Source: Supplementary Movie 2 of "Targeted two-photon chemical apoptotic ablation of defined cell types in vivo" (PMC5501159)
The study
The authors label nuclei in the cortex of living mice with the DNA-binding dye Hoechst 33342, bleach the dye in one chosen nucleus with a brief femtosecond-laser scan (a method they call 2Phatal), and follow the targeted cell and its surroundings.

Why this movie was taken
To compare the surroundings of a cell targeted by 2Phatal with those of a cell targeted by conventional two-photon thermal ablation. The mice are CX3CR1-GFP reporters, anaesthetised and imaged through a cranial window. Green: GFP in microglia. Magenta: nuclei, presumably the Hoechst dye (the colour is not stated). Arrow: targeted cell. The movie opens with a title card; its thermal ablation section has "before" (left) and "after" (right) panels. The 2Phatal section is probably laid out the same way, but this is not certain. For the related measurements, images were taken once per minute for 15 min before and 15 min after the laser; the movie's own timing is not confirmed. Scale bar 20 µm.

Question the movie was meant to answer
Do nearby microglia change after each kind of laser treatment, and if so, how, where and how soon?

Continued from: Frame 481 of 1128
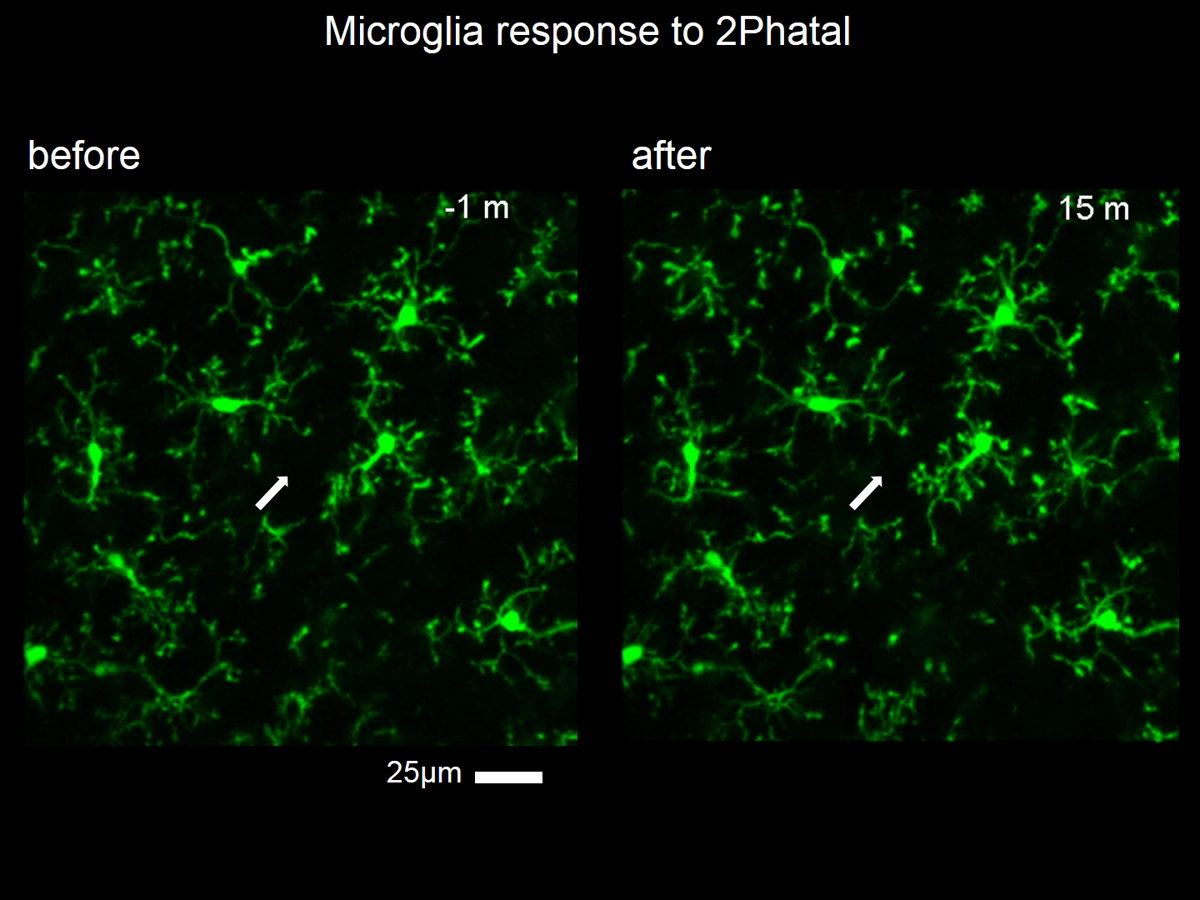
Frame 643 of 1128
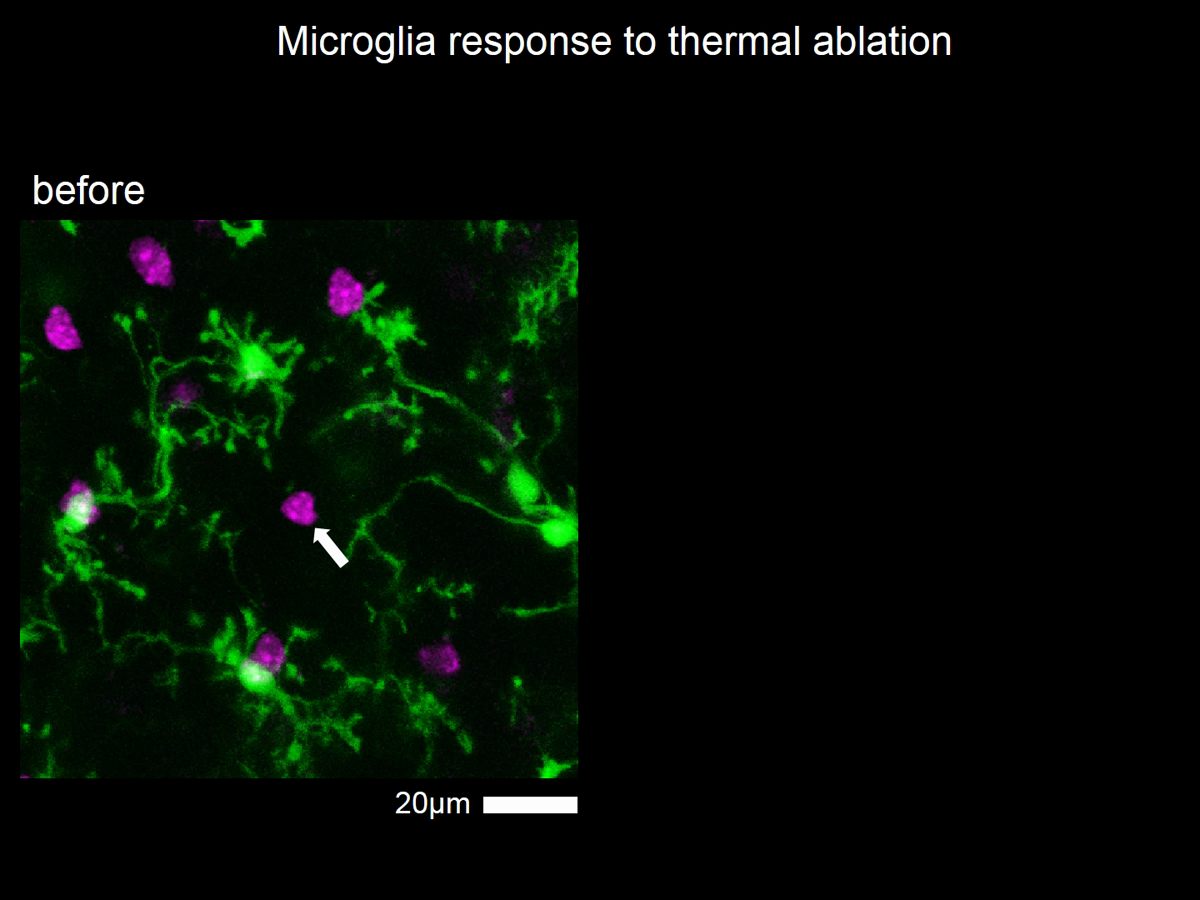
The 2Phatal target still holds a compact nucleus in the "after" view, with about 60% less Hoechst signal and a smaller apparent outline, while neighbouring nuclei keep theirs. That confines the bleaching to the target and shows no recovery of its dye by the end of the series, as expected if bleaching removed dye without bursting the nucleus. Against this nuclear landmark, the right-hand neighbour's tuft is roughly 3 µm closer than in the "before" view, leaving its tips only 3–4 µm from the nuclear edge. Weak attraction of this one arbor is plausible. Other neighbours have not converged, including the left-hand cell, whose tip was already about 4 µm from the nucleus before the laser, so chance surveillance remains possible.

The movie now turns to a different patch of cortex before thermal ablation. Microglia here are again ramified, including a pair of somata to the right that send long branches inward. The target lies between arbors, with the nearest visible tips roughly 8–10 µm from its nucleus, so several cells could reach a leak within minutes. No nearby process encloses it before the laser. The ablation response is not yet shown.

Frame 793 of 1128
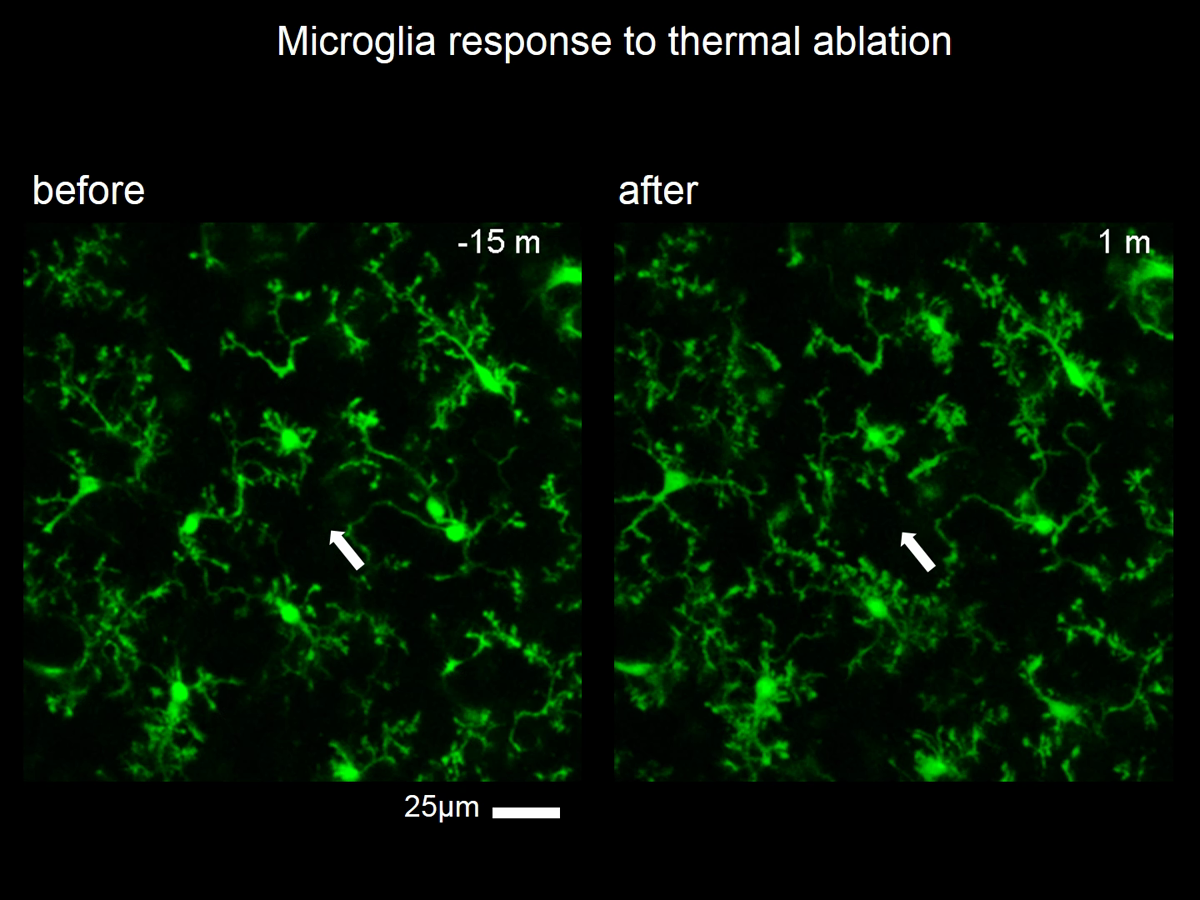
Thermal ablation has physically damaged its target, but one minute later the microglia have not visibly converged on it. Right after the laser, a faint irregular patch about 6–7 µm across, with a small satellite, appears where there had been almost no signal. Surrounding processes differ between these two close-ups, so depth changed slightly, but GFP-channel signal at the target is also about threefold higher at +1 min than at −15 min. Its place and speed suggest autofluorescence from heat-altered cell material, which in other work marks the site of laser damage (PMC6513965), rather than arriving microglia. A ruptured membrane is likely, and with it ATP release, but neither is measured here.

At +1 min the microglia still look ramified and the space around the target remains largely free of processes; the long branch from the right-hand cell is still about 10 µm from its centre. At 1.6–2.6 µm/min, attracted tips would barely have moved.

The fuller arbor below the target is weak evidence of a response: some somata have faded while others have brightened since −15 min, which suggests a slightly different imaging depth. The test is whether processes now advance together from several sides, unlike the single arbor after 2Phatal.

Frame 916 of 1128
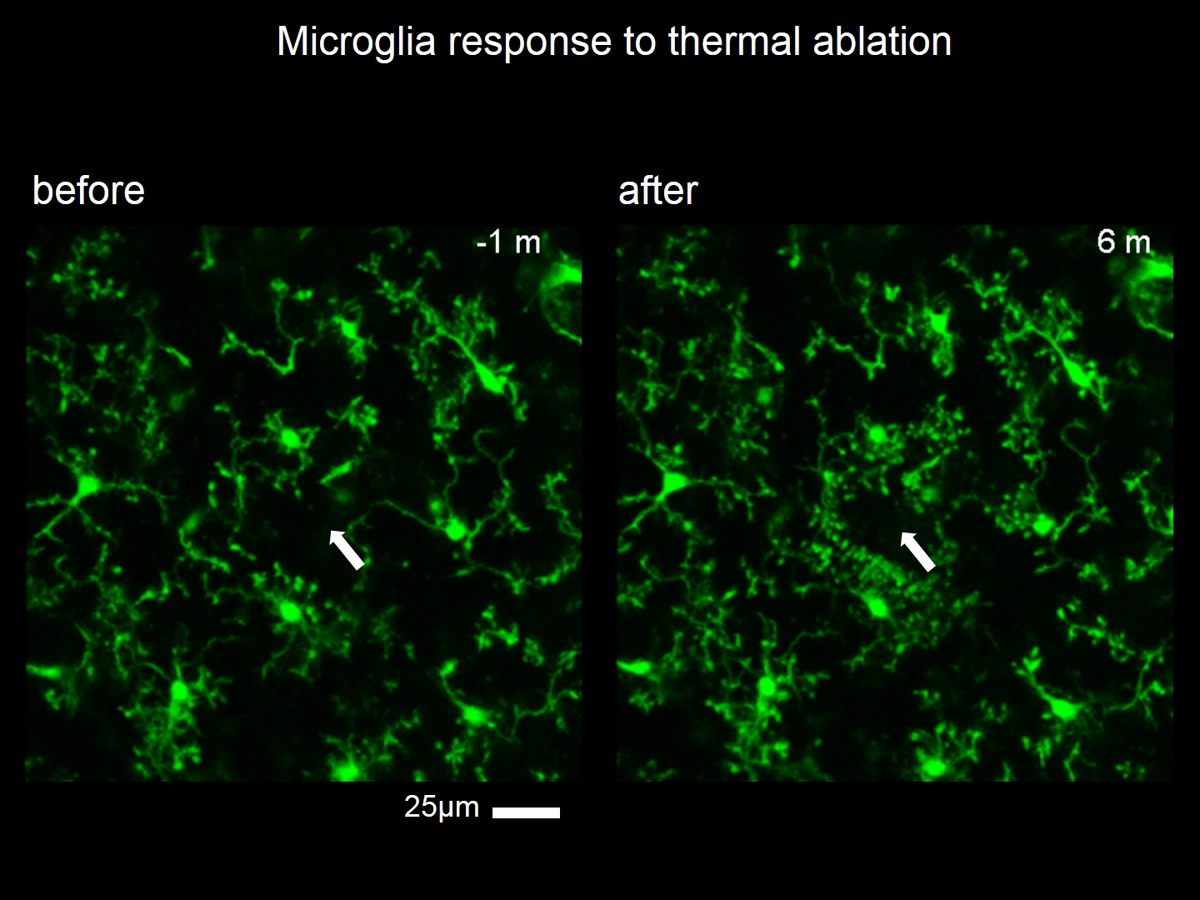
Several microglia are now sending processes toward the ablated cell, the multi-sided response that was missing after 2Phatal. The cell below leads: its arbor gained only modestly before the laser, then filled out by roughly half between −1 and +1 min, more than remote tissue did. By 2 min the cell above is also thickening, and by 6 min both carry dense sprays of short, bulb-tipped branches facing the target, and similar tips gather to its left. The right-hand cell grows a tuft from 2 min while its long inward branch thins to a beaded strand. In other work ATP produces such bulbous tips through P2Y12 (PMC7769883). Most somata stay put and distant arbors keep their surveying form, so the signal is probably local and diffusible. ATP and ADP from a ruptured cell fit this delay and geometry, though neither is measured.

The tips have not yet closed in. The clear space has narrowed from about 30 to 23 µm and lies mostly to the left of and below the target; on the upper right, beside a thick branch, tips are already about 5 µm from its centre.

Before the laser, tips turned over without converging. Some somata gradually fade or brighten from −15 min, a slow depth drift that continues smoothly across the laser and so does not explain the abrupt change in the lower arbor.

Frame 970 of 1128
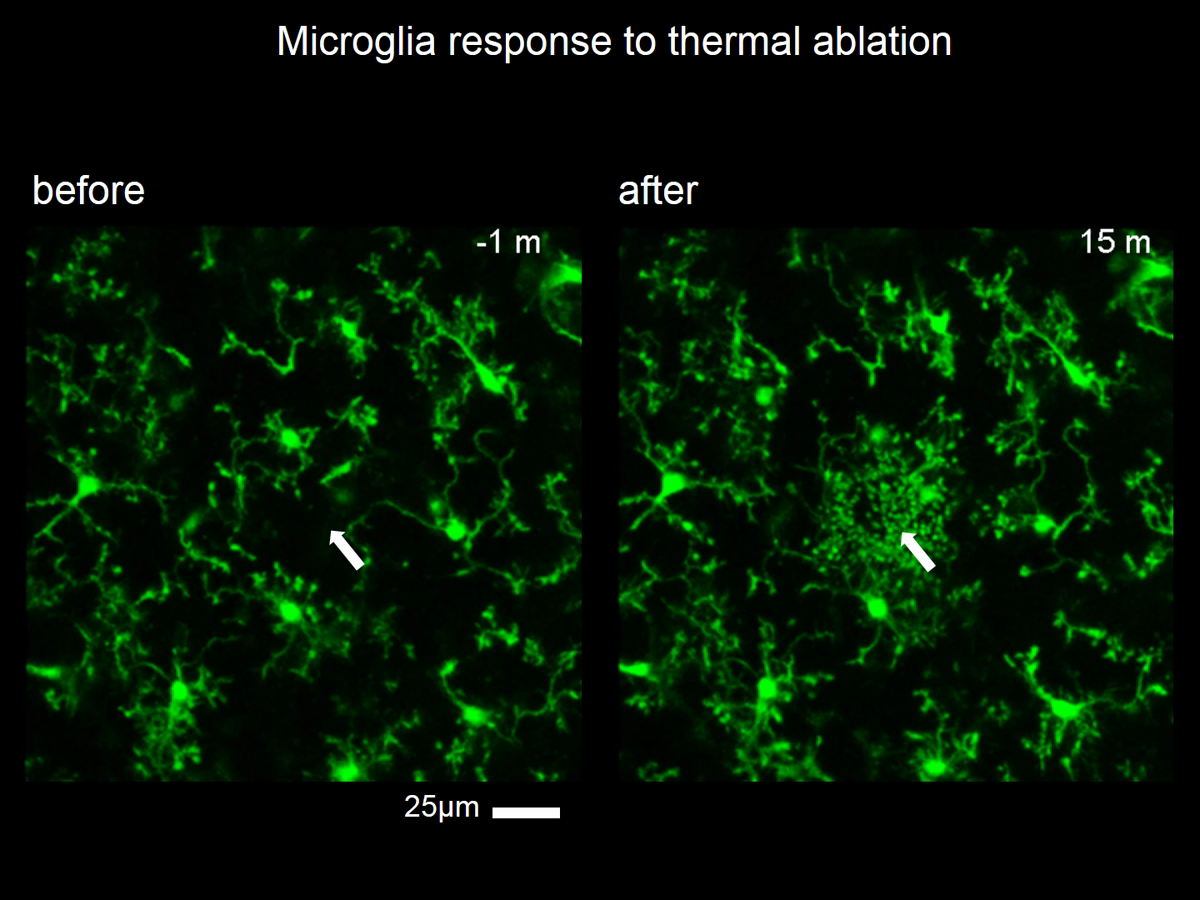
The microglia have now closed around the ablated cell, turning the early ring of attracted tips into a dense cluster at the injury. The closure is lopsided. Tips on the upper right come within about 3 µm of the target's centre by 8 min and cover it by 11–12 min, while those from above, below and the left close in on a remaining gap to its left. That gap shrinks from about 23 µm across at 6 min to 13 µm at 12 min and about 6 µm at 15 min, when it is nearly filled. Its edge therefore advances at roughly 1 µm/min in this plane, a little slower than the 1.6–2.6 µm/min reported for single-cell laser damage (PMC6513965).

The responding cells' main bodies remain in place and distant arbors stay ramified, so this is local process recruitment, not cell migration. The crowded bulbous tips probably wall off debris, but this view cannot distinguish covering the cell from entering or engulfing it.

The right-hand cell contributes little: its long inward branch fades from view and its tuft stays short of the cluster. A soma-sized body on the upper right brightens steadily from before the laser, so a microglia drifting into focus may supply some of the leading tips. Over the same 15 min, the 2Phatal target drew no comparable convergence.

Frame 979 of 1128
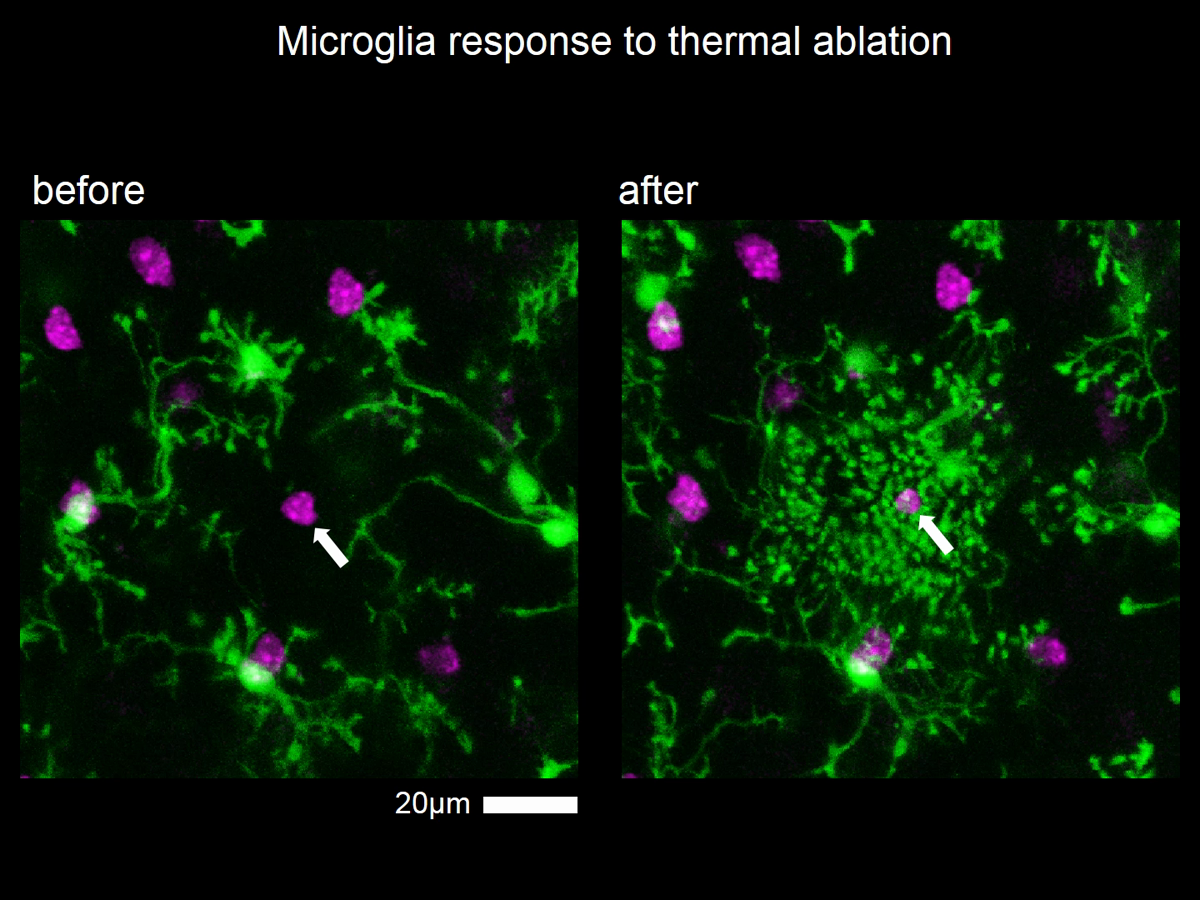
The target's nucleus now lies inside the field of microglial tips, so the earlier filling of the clear space was convergence on the damaged cell. The nucleus is still Hoechst-labelled and compact, and about a quarter narrower, roughly 7.4 to 5.7 µm across, yet its brightest parts are about as strong as before. Neighbouring nuclei keep or slightly increase their size, so the narrowing is unlikely to be only a depth shift or bleaching, and heat-induced collapse is the better reading. GFP-channel signal over much of it could be overlying processes or autofluorescence, so engulfment is not shown. The neighbours' intact outlines suggest confined damage.

The tips nevertheless fill a zone roughly 50–55 µm wide, far larger than one cell body, and are densest at the nucleus, thinning outward. Probably a diffusing signal such as ATP set the reach of the response, with crowding keeping later tips outside.

The right-hand cell's long inward branch is no longer seen, and its tuft stays outside the cluster. The lower cell retains many fine branches facing away, so it has added processes toward the lesion without stripping the rest of its arbor.

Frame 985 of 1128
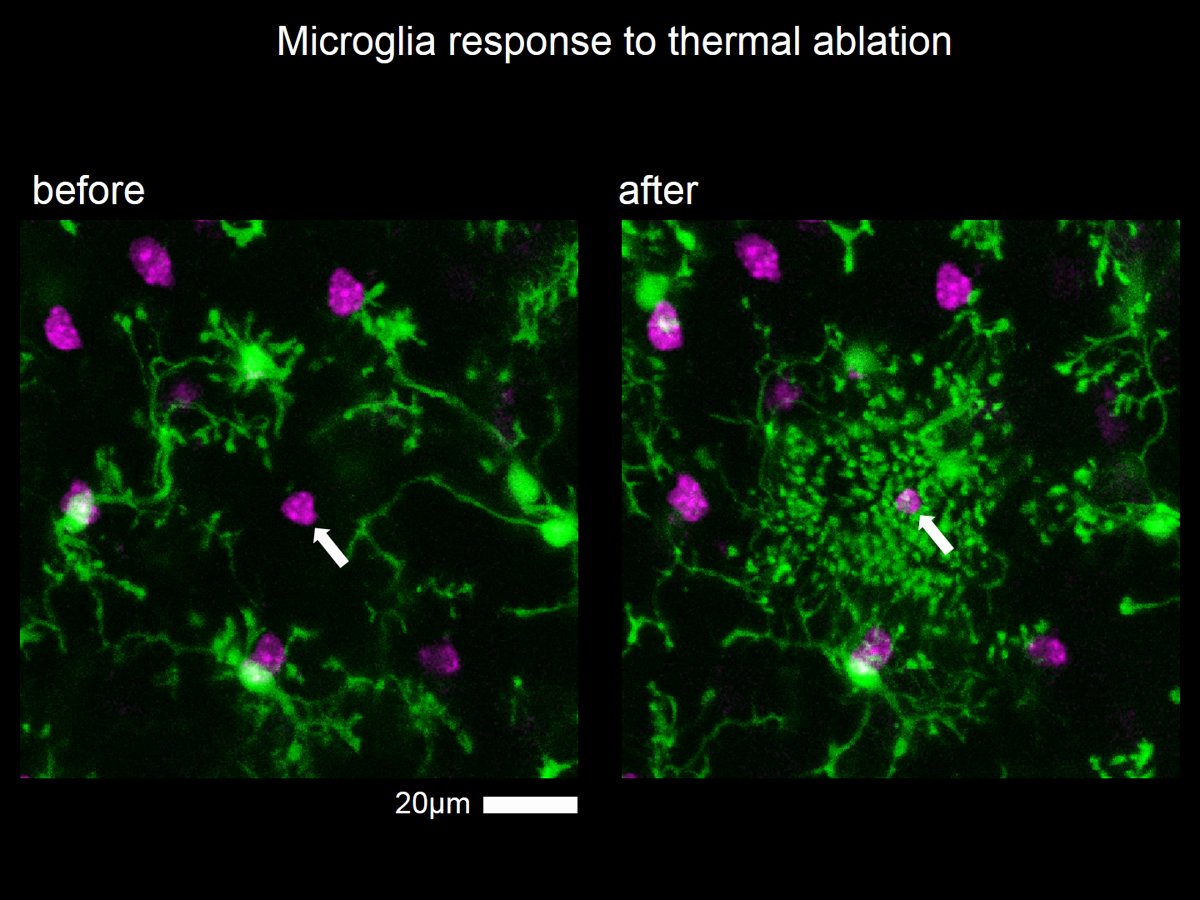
The microglia show no further change here: the same before and after views are being held, with the damaged nucleus and surrounding tips unaltered, so this says nothing about whether the response has peaked, stabilised or begun to clear the cell.

The held pair does refine the picture of the cluster. A dense, soma-sized GFP patch, fed by a thick branch, lies roughly 12 µm from the nucleus. The same place already carried a faint blurred glow before the laser, which brightened steadily through both series, so the patch is probably a microglial body coming into focus rather than lesion material. Tips remain most crowded against the nucleus whether or not this patch is counted.

The left-hand soma has lost its GFP signal over a persisting nucleus, and another soma has appeared farther up on that side. Both changes began well before the laser and ran on smoothly, which fits slow depth drift better than migration. Because neighbouring nuclei keep their size, this drift is small and does not readily explain the target's narrower nucleus. It also cannot explain the dense, multi-sided convergence of tips.

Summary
Microglia survey the cortex with motile processes and, in other work, follow ATP and ADP through P2Y12 toward damaged cells. Before either laser treatment, their tips turned over without converging on the target.

During the 20 s 2Phatal dose, Hoechst faded steadily in a nucleus that kept its outline, with no visible burst. About 60% of the target's signal was still missing at the end, while neighbouring nuclei kept theirs. From 1 to 15 min afterward, microglia kept surveying. Only the right-hand neighbour's tuft came closer, from about 11 to 6 µm from the target's centre between −1 and +1 min, after ranging over 7–11 µm before the laser; it then gained less than 1 µm.

After thermal ablation, a small, probably autofluorescent lesion appeared at once. The arbor below the target was already filling out by +1 min, without closing in, and the cell above joined by 2 min. By 6 min bulb-tipped processes bordered an off-centre clear space about 23 µm across. Tips reached the target from the upper right first, covering it by 11–12 min, and the gap on its left was nearly filled by 15 min, an advance of roughly 1 µm/min. The target's nucleus ended about a quarter narrower. Distant arbors stayed ramified. This fits a local diffusible signal from a ruptured cell, though neither leakage nor ATP was measured.

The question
Yes for thermal ablation. Nearby microglia responded from about 1–2 min, obviously by 6 min (frame 916), and packed around the target by 15 min (frames 970–985). After 2Phatal, no comparable multi-sided response appeared through 15 min (frames 307–481). The slight approach of one arbor, already present at +1 min, could be brief attraction or ordinary surveillance.

The movie answers clearly for these two examples, but only partly in general. It shows one target per treatment in different patches of cortex, with slow depth drift and no later follow-up. It shows that this 2Phatal exposure was not enough to cause convergence, but not which signal differed.

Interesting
1. Bulb-tipped processes became dense around a clear space before filling it, and they filled it unevenly: the upper right reached the target minutes before the left side closed. Tips may multiply or swell on sensing a signal, then advance; the lopsidedness may reflect which cells start nearest. The sequence is fairly certain, the mechanism is not. Fast volumetric imaging with an extracellular ATP sensor, with and without P2Y12 blockade, would test it.

2. Neighbours responded unequally: the cells above and below the ablated cell contributed densely, while the right-hand cell made only a modest tuft as its long inward branch thinned and disappeared. It may have traded one process for many, or lost the branch to drift. Distance, receptor level or competition for space could also matter. Confidence is moderate. Sparse multicolour labelling of microglia, with volumes repeated over many ablations, would assign each tip to its cell.

3. The two lasers left different targets. The ablated nucleus narrowed by about a quarter without losing peak Hoechst brightness and gained GFP-channel signal within a minute, whereas the 2Phatal nucleus dimmed with no such signal. This suggests physical collapse against photochemical loss, with moderate confidence from one cell each. A membrane label in the target, a dye-exclusion test, spectral imaging for autofluorescence and later electron microscopy could test this and separate covering from engulfment.

